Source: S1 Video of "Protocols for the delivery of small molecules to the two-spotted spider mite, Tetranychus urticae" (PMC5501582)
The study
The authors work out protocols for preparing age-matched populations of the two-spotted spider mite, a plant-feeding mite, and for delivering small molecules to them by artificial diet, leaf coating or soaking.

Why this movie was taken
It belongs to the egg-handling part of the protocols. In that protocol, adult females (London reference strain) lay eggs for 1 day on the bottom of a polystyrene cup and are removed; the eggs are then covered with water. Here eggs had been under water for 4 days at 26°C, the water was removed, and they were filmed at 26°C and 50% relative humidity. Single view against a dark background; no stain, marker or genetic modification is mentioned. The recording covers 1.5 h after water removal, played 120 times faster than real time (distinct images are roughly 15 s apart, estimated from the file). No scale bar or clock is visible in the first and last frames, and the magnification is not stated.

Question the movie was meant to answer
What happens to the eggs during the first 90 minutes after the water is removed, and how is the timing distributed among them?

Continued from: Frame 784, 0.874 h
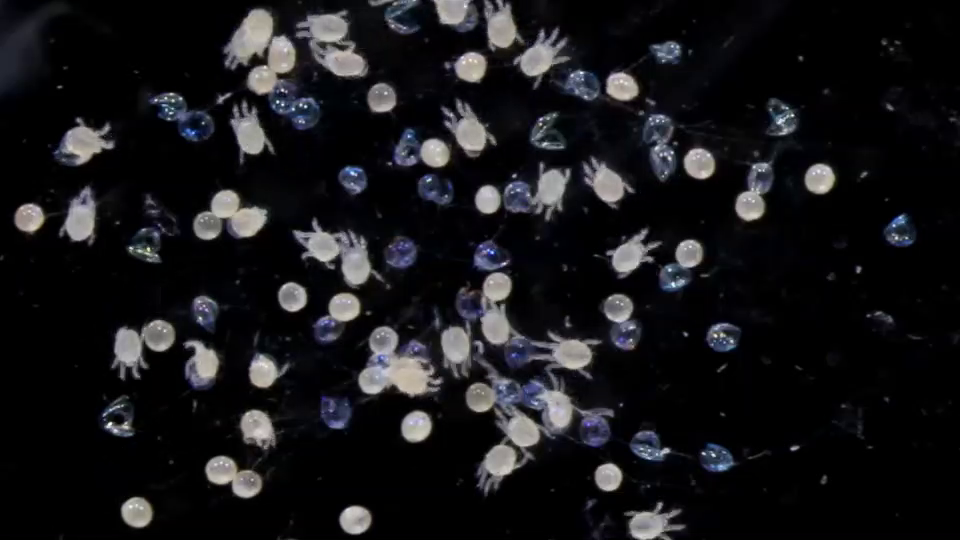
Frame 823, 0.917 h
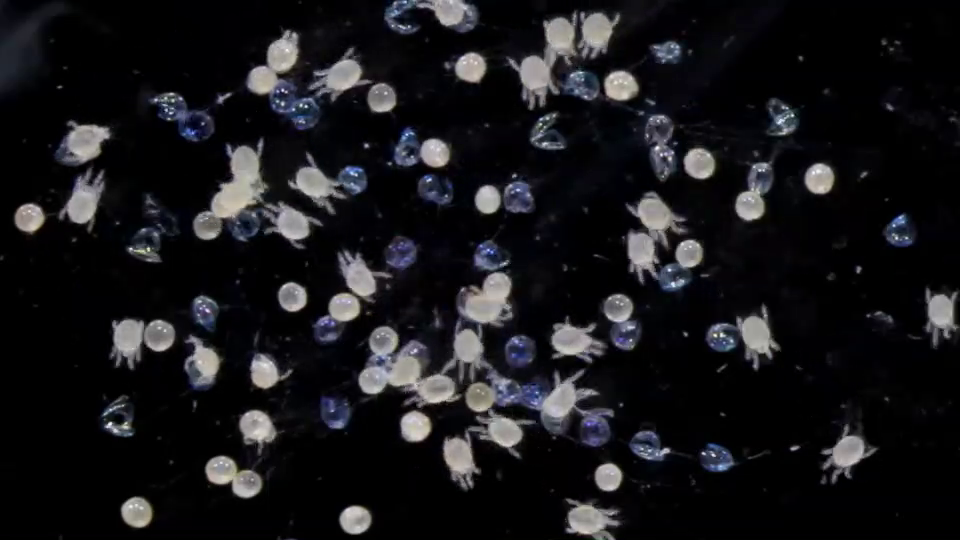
Two long-held embryos make progress, so the slow tail of hatching continues. In the group of three left of centre, the embryo that had shown projections since about 0.69 h is still in place at 0.881 h, has its body outside the shell by about 0.891 h and leaves a clear chorion by about 0.897 h. Its hold of about 12 minutes ended in exit within about a minute, again fitting grip by the shell followed by sudden release. Below centre, a larva that had stayed in one place for most of the interval now stretches forward with what looks like its shell at its rear, probably sliding free.

In the upper-left group, another embryo now appears to have legs through its chorion. The far-upper-left larva and three at the lower left remain attached or close to their shells despite working legs.

About 28 eggs still look closed, including the greyest, so new openings are few. Some larvae now walk beyond the egg patch, so they are beginning to disperse.

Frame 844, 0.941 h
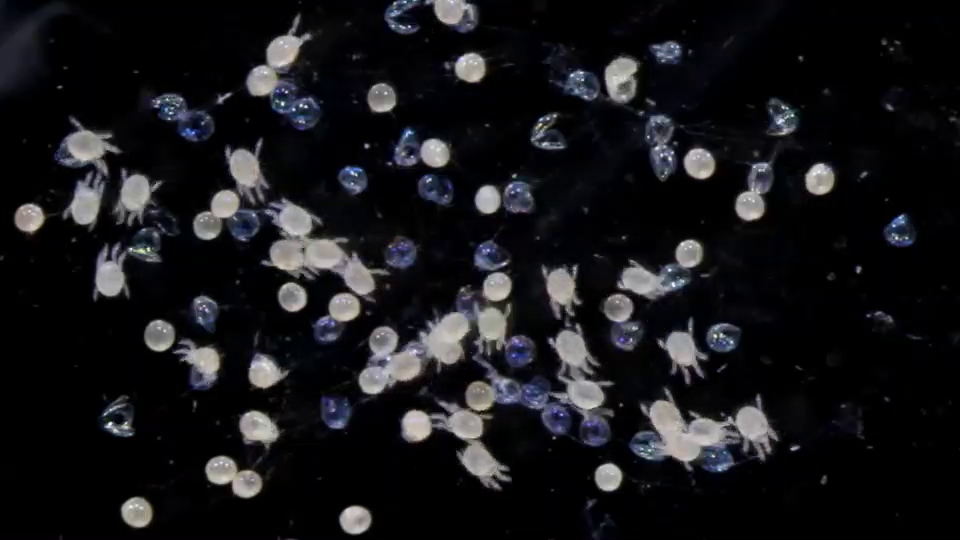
New openings have become rare, but one embryo that had remained enclosed now starts to hatch. In the upper part of the group, right of centre, its egg had been drawn into a point and then a lens shape over the preceding minutes, so its larva was probably already pressing on the shell. It rounds up again by about 0.924 h, shows a dark gap by 0.933 h, and is elongated by 0.941 h. The shell therefore splits quickly, but only after a long spell of deformation. Larvae had just been walking beside it; many touched eggs have stayed closed, so this one coincidence is weak evidence for contact as a trigger.

Below centre, the stretching larva moves off by about 0.922 h and leaves a clear chorion, so it was probably in its last step of exit. In the upper-left group, the embryo with legs out now extends further but stays in place, as do the far-upper-left larva and three at the lower left, one with its legs spread wider. Shell grip still probably limits their release.

About 27 eggs look closed, including the greyest. Some free larvae gather briefly on empty shells at the lower right, so dispersal is not steadily outward.

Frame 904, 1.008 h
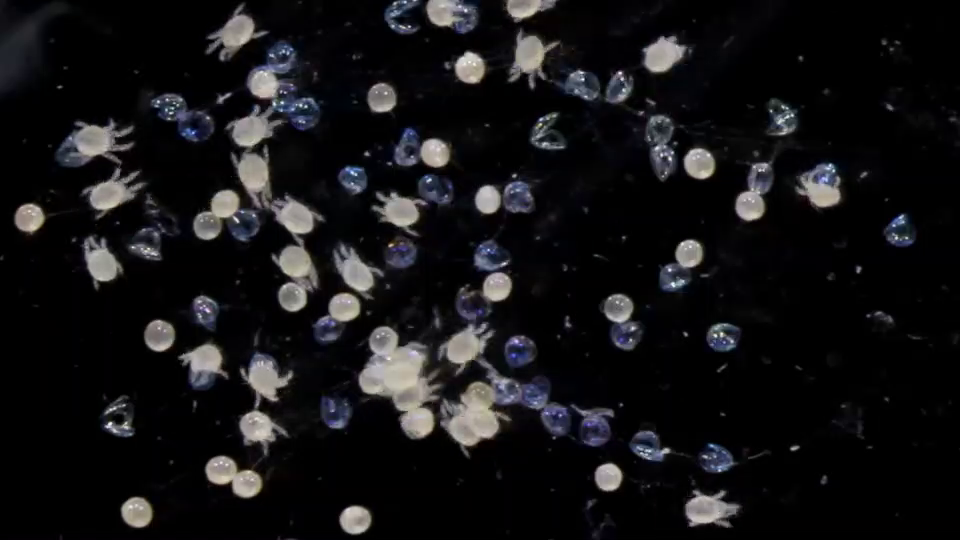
Hatching continues in its slow tail, but the newest openings are fast. The upper embryo right of centre that split at about 0.933 h is beside an empty chorion by 0.963 h, under two minutes later. A far-right egg, round at 0.952 h, is elongated and open by 0.974 h; its larva is largely out beside a clear shell by 0.985 h, then stays there. No larva was near it as it opened, so contact is again not required. Late hatching is therefore not necessarily slow: these embryos probably reached readiness later, then split the shell normally.

Embryos that opened earlier are also coming free. The upper-left one with legs out leaves an empty chorion by about 0.997 h, and a lower-left one has its legs and most of its body out by 1.008 h. Its two lower-left neighbours and the far-upper-left larva remain at their shells.

Free larvae leave the lower-right shells within about 40 seconds, and several now crowd around central eggs. About 25 eggs still look closed, including the greyest.

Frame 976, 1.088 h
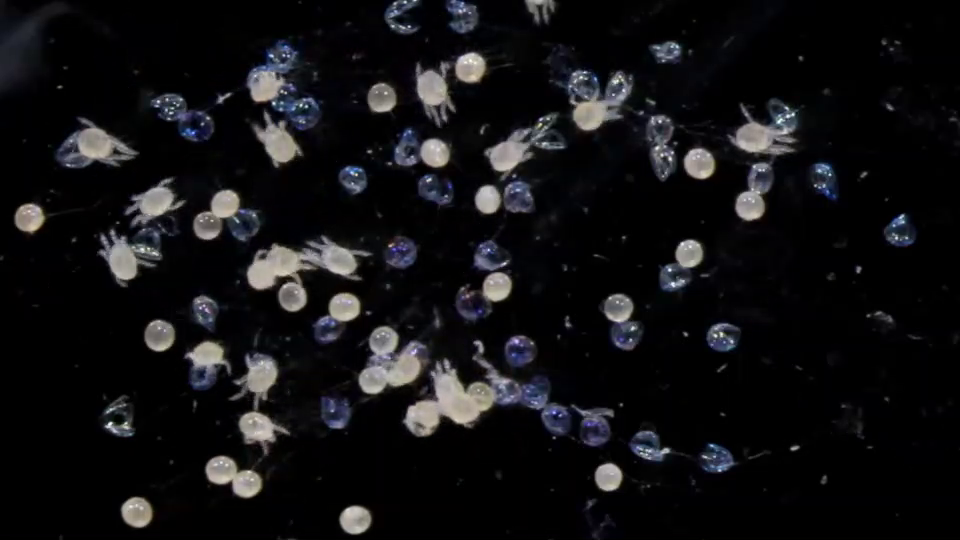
Few embryos start to hatch now, and two that are opening do so slowly. The lone egg below centre gapes along its lower edge by about 1.02 h, and by 1.088 h a hollow shows in its shell beside the still rounded body. In the upper-left chain, another embryo shrinks back from a glinting, emptying part of its chorion from about 1.04 h, though it has not walked away. With these two open, about 23 eggs still look closed, including the greyest. The embryos that were ready have probably mostly hatched, leaving a group that is younger, delayed or inviable; this movie alone cannot separate these.

Earlier openings are also finishing. The far-right larva, mostly out at 0.985 h, walks off between about 1.02 and 1.04 h, leaving a clear chorion, so it paused at least two minutes after exit. At the upper edge, the larva that had long sat beside its gaping shell leaves by about 1.05 h, so this was another long delay.

The far-upper-left larva and three at the lower left still move their legs beside their shells without leaving, so adhesion or incomplete exit may hold them.

Free larvae disperse unevenly: some leave at the lower and right edges, while two near the left-centre eggs stay in contact from about 1.035 h. The crowd in the central cluster thins, exposing round, intact eggs.

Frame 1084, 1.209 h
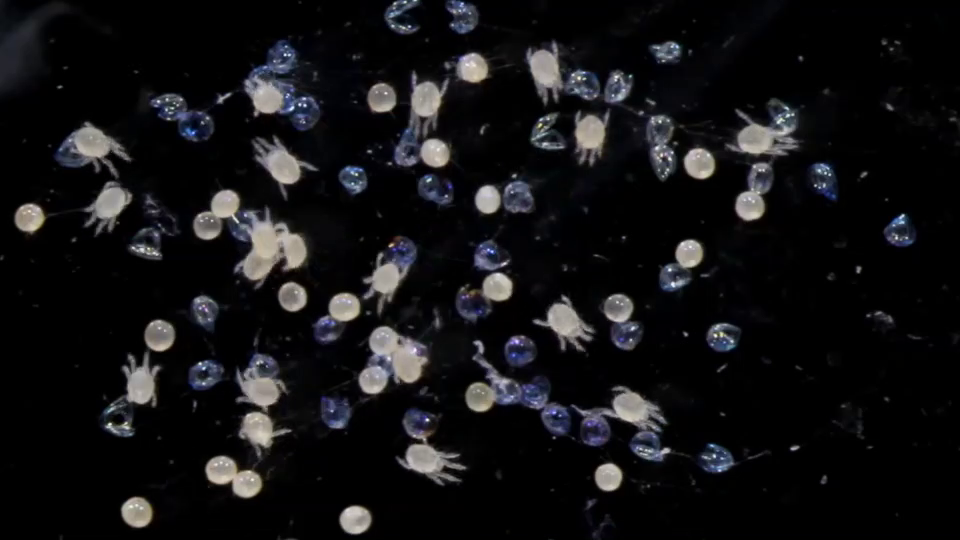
Hatching is running out but has not stopped: two embryos already opening come out in just over seven minutes, and no closed egg clearly splits. In the upper-left chain, one draws its legs from its glinting shell at about 1.105 to 1.12 h and then stays beside it. Below centre, the embryo in the gaping chorion is still held at 1.148 h, stretches clear by 1.169 h, shows its legs by 1.189 h and walks off by 1.209 h. About 23 eggs still look closed, including the greyest, so a large minority is younger, delayed or inviable.

One of the three long-held lower-left larvae also walks away by about 1.11 h, leaving an empty shell, while the other two and the far-upper-left larva stay. I leaned too heavily on shell grip for such stillness: free larvae on the right also hold one place for about five minutes, so resting may explain some of it.

About five larvae crowd over a left-centre egg around 1.148 h, then separate, and two or three regroup nearby. The egg emerges round, again arguing against contact as a trigger; the clumping probably reflects mutual attraction or chance encounters.

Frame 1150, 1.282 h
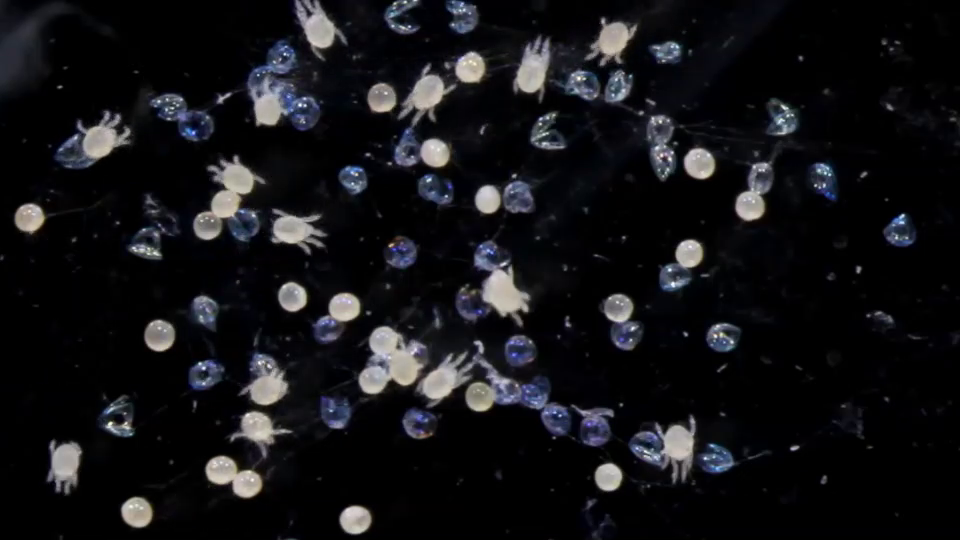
No embryo gets out and no closed egg visibly splits over about four and a half minutes, but one embryo starts to press on its shell. In the pair of touching eggs near the centre, the remaining egg, greyish at the start, is drawn out from about 1.235 h and is pear-shaped by 1.256 h; it keeps a point until a larva covers it near the end. Its larva is probably pushing. I count about 23 closed eggs, including most of the greyest. This long plateau after the early wave fits a group of embryos that were ready when the water came off, plus a remainder that is younger, delayed or inviable.

The larvae alternate walking with rest. The one at the far-right shells stays until about 1.221 h, then walks off the field by 1.270 h; another settles between two lower-right shells from 1.246 h. The left-centre clump breaks up, and later pairs separate within about a minute, favouring chance encounters over lasting aggregation.

The far-upper-left larva, one in the upper-left chain and two at the lower left remain at their shells, even after another larva climbs onto the lower-left pair, so resting and incomplete release both remain possible.

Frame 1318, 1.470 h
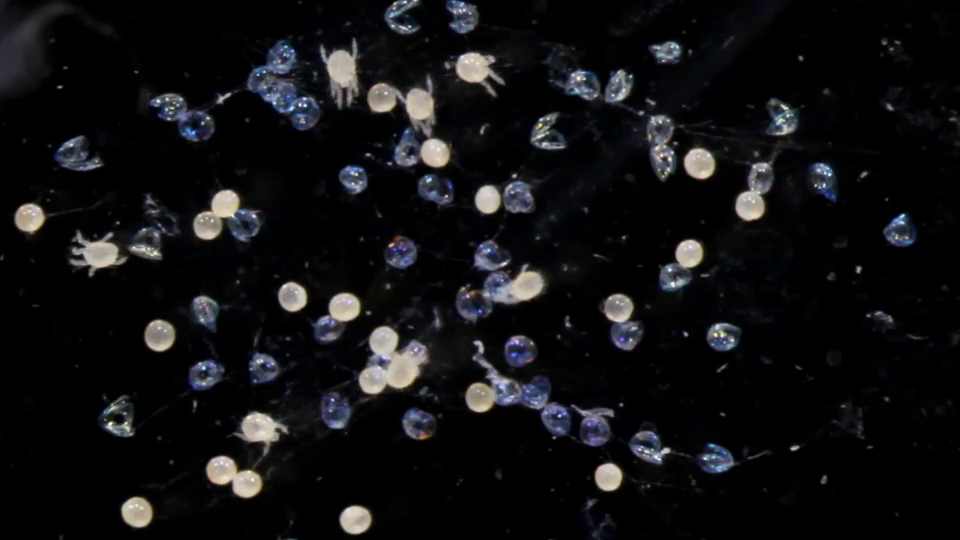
Two more embryos open, so late hatching continues at a low rate. In the pair of touching eggs near the centre, the pear-shaped egg gives way at about 1.316 to 1.326 h, when a glinting chorion appears behind a stretching larva; the larva is still held there at 1.470 h. In the upper centre, another egg is pulled into a point at about 1.29 to 1.31 h, rounds up again, and puts legs through its shell from about 1.36 h, with the body still inside at the end. Both shells deform before they split, as in early hatchers, so these embryos probably matured later or needed longer in air.

The far-upper-left larva turns beside its shell and leaves by about 1.35 h, some 40 minutes after its limb first appeared. The larva at the upper-left chain and one of the lower-left pair also leave empty shells by about 1.38 h, while the other lower-left larva stays, so the long holds were mostly delays, not failures.

Most free larvae have left the patch. About 21 eggs remain closed, including nearly all of the greyest: some 50 of 71, or 70%, have opened, many in the early wave, favouring release of waiting embryos with a slower remainder.

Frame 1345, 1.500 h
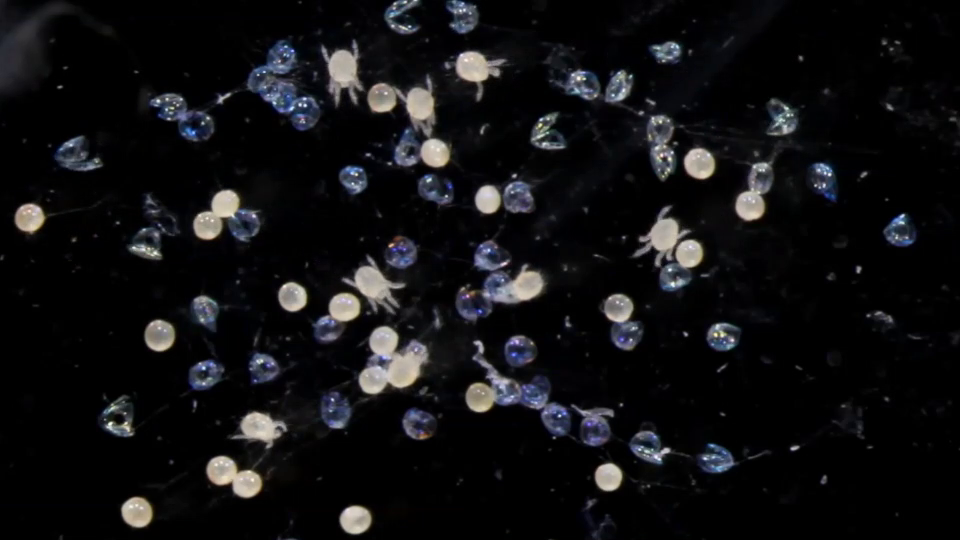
The recording ends with hatching still in its slow tail: over these last two minutes no closed egg splits and no embryo visibly gets free. The embryo near the centre remains held at its chorion, now more than ten minutes after its shell opened, and the late upper-central one still has its legs out without leaving. One lower-left embryo, its legs out since about 0.70 h, also stays in its shell. In the central cluster, where the very first egg opened, a larva still sits beside its shell. Twenty-one eggs look closed, beside 50 that have opened.

The larvae keep exploring. One on the left climbs over the far-left egg and leaves it round within about 30 seconds; another crosses the right side to an unhatched egg.

Overall, the first larvae emerged about 20 minutes after the water came off, half of the hatchers had left their shells by about 39 minutes, and stragglers continued to about 80 minutes. With no larvae or clearly empty shells at the start, this favours submersion holding back ready embryos, with age probably spreading the rest. The film cannot show whether oxygen or drying released them, or whether the closed eggs are viable.

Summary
Mite embryos develop inside a chorion, and the finished larva must open it and pull itself free. All 71 eggs were whole when the water came off. The first shell, in the central cluster, deformed at about 0.12 h, and the first larvae walked away at about 0.36 h. Hatching then surged at about two exits a minute: two shells were vacated at 0.388 h and 19 at 0.532 h. It slowed to about one a minute, with 22 vacated at 0.603 h and 28 at 0.690 h, and then trailed off, with eggs still opening around 1.36 h. By 1.500 h 50 eggs had opened, four of them with a larva still at the shell, and 21 looked closed.

Before the shells split, eyespot-like marks moved across some eggs. In the first 12 minutes the interior of eggs that later opened changed about 1.8 times as much as that of eggs that stayed closed. This fits the known rotation by which the larva probably cuts its chorion (PMC7645644). The shell was then drawn out of round and gaped, the legs came through, and the body slid free. Exit took a minute or two in some, while others stayed at their shells for many minutes. Larvae walked or rested, wandered over other eggs and gradually left the patch. Eggs walked over by larvae often stayed closed, so contact was not a reliable trigger.

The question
The movie answers the descriptive question clearly: 70% of the embryos open their shells within 90 minutes. All are enclosed at 0.000 h, the wave is under way at 0.562 h, the slower tail shows at 0.810 and 1.008 h, and 21 eggs remain closed at 1.500 h. Timing is clustered but not synchronous: half of the hatchers were out by about 0.64 h.

It answers the cause only partly. No hatching before exposure, then a wave, favours submersion holding back ready embryos. Eggs of this species die after more than about 8 h without oxygen, and air at 100% humidity has been used to line embryos up just before hatching (PMC7645644), so a wet surface may matter more than lack of oxygen. In the paper's film of resting females moved from 100% to 50% humidity, the first leave their old cuticles within about 15 minutes, but they were also warmed. Without a never-submerged or still-submerged control, oxygen, drying and age cannot be separated here.

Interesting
1. Working legs do not ensure release. The lone central embryo took about nine minutes after its limb appeared, the far-upper-left larva about 40, and a larva still sat by the first shell to open at the end. Shell adhesion, weak force or resting could explain this; some still larvae were only visitors on old shells. The delays are clear; their cause is uncertain. Close-up filming at different humidities would help.

2. Greyness at the start predicts failure to hatch in time: nine of the ten greyest eggs stayed closed, against 12 of the other 61. Four of those nine became clearly paler by 1.500 h. The embryos may be younger and still maturing, or air may be entering beneath the chorion. I am confident of the association, less of its meaning. Transmitted-light imaging with individual eggs followed to hatching could test it.

3. Hatched and closed eggs are intermixed: neighbours were no more alike than chance in a permutation test. Among hatchers, though, those on the right tended to leave earlier (rank correlation about 0.4). Drying that began on the right could do this, but so could laying order. Confidence is low in one field. Recording each egg's laying time and mapping drying would separate these.

